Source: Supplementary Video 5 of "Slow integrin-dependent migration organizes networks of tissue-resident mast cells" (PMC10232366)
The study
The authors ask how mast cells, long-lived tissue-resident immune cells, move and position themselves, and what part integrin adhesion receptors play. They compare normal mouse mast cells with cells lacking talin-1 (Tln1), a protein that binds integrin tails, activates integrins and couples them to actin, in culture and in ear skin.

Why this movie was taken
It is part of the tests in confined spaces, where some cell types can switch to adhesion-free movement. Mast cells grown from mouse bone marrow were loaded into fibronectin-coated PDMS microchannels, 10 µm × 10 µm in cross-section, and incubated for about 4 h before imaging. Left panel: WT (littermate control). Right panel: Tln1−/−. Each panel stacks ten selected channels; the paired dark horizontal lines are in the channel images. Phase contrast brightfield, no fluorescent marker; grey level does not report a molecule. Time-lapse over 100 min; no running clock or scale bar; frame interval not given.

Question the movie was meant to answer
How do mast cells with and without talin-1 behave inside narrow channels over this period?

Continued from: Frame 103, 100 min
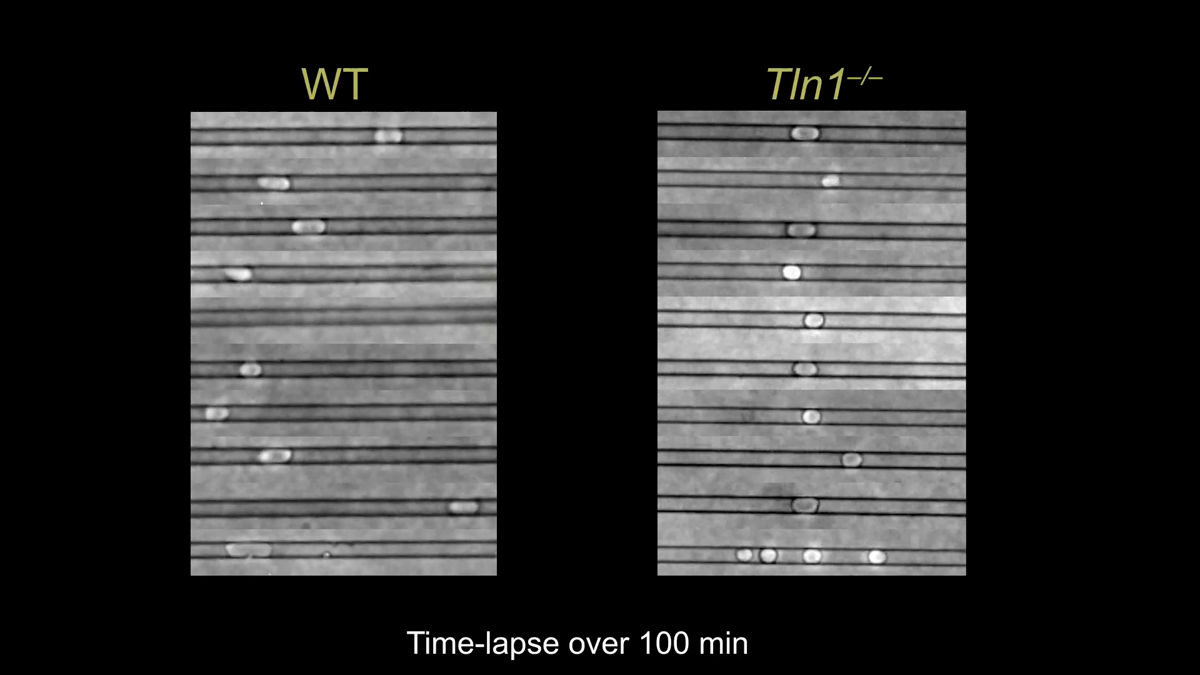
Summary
Mast cells in these channels appear to move by gripping fibronectin through integrins that talin-1 activates and links to actin, then contracting and releasing the rear. From 0 to 57 min, most WT cells travelled the same way, unevenly: the fastest covered about 140 µm by 11 min, and several others passed 100 µm over the movie. Repeated wedges and retracted rear tails on the walls fit cycles of attachment, pulling and release. The lowest WT cell stopped making headway at about 30 min, after 50 min some others reversed or stalled, and from about 76 min the shared direction broke down.

Tln1−/− cells mostly stayed rounded, often touching both walls but rarely showing a front or tail. Most ended within about 10 µm of their start. Four did not: three moved about 60, 32 and 26 µm net the same way, and one in a shared channel moved about 15 µm the other way. The 60 µm mover repeatedly bulged into short-lived rounded lobes, so at least this cell could still change shape. Confinement therefore did not restore effective migration, but displacement was not zero.

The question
WT mast cells migrate, change shape and sometimes reverse inside the channels, whereas most Tln1−/− cells remain round and nearly parked. The movie answers this behavioural question clearly for the selected cells: compare 0, 19 and 57 min for WT travel, 83 and 100 min for reversals, and 0 with 100 min for Tln1−/− cells. It answers only partly why. The result supports talin-dependent traction and argues against an efficient adhesion-free fallback, and the study's under-agarose movie agrees, with Tln1−/− cells keeping their places for hours. But adhesion, actin and fluid flow were not imaged here. Ten chosen channels per genotype and different starting positions also prevent estimates of population speed or the fraction of motile cells.

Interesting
First, three Tln1−/− cells drift the same way in small steps and with setbacks, while large plugs and most cells sharing a channel stay put. This could be weak talin-independent motility or flow carrying poorly attached cells. The lobes on the fastest drifter (14, 46, 70 min) suggest an active cortex that slips for want of grip; faster rearward actin flow is reported in the study's movie of Tln1−/− cell edges. The displacement is clear, the cause uncertain. Tracer beads, plus actin or myosin inhibitors, would separate them.

Second, one compact WT cell leaves view, apparently returns, runs against the others until about 73 min, then turns again, with jumps of 35–70 µm in 3–6 min. This could be rapid repolarization with brief grip, or local flow. I am fairly sure of the jumps, less of cell identity and cause. Actin and myosin reporters imaged with beads would test it.

Third, WT cells domed on one side wall still advance, and one shows two opposing tips before rounding up (57–95 min). One-sided adhesion may suffice, with competing fronts delaying progress. Confidence is moderate because floor and ceiling contacts are hidden. Coating single walls and imaging paxillin in three dimensions would test this.

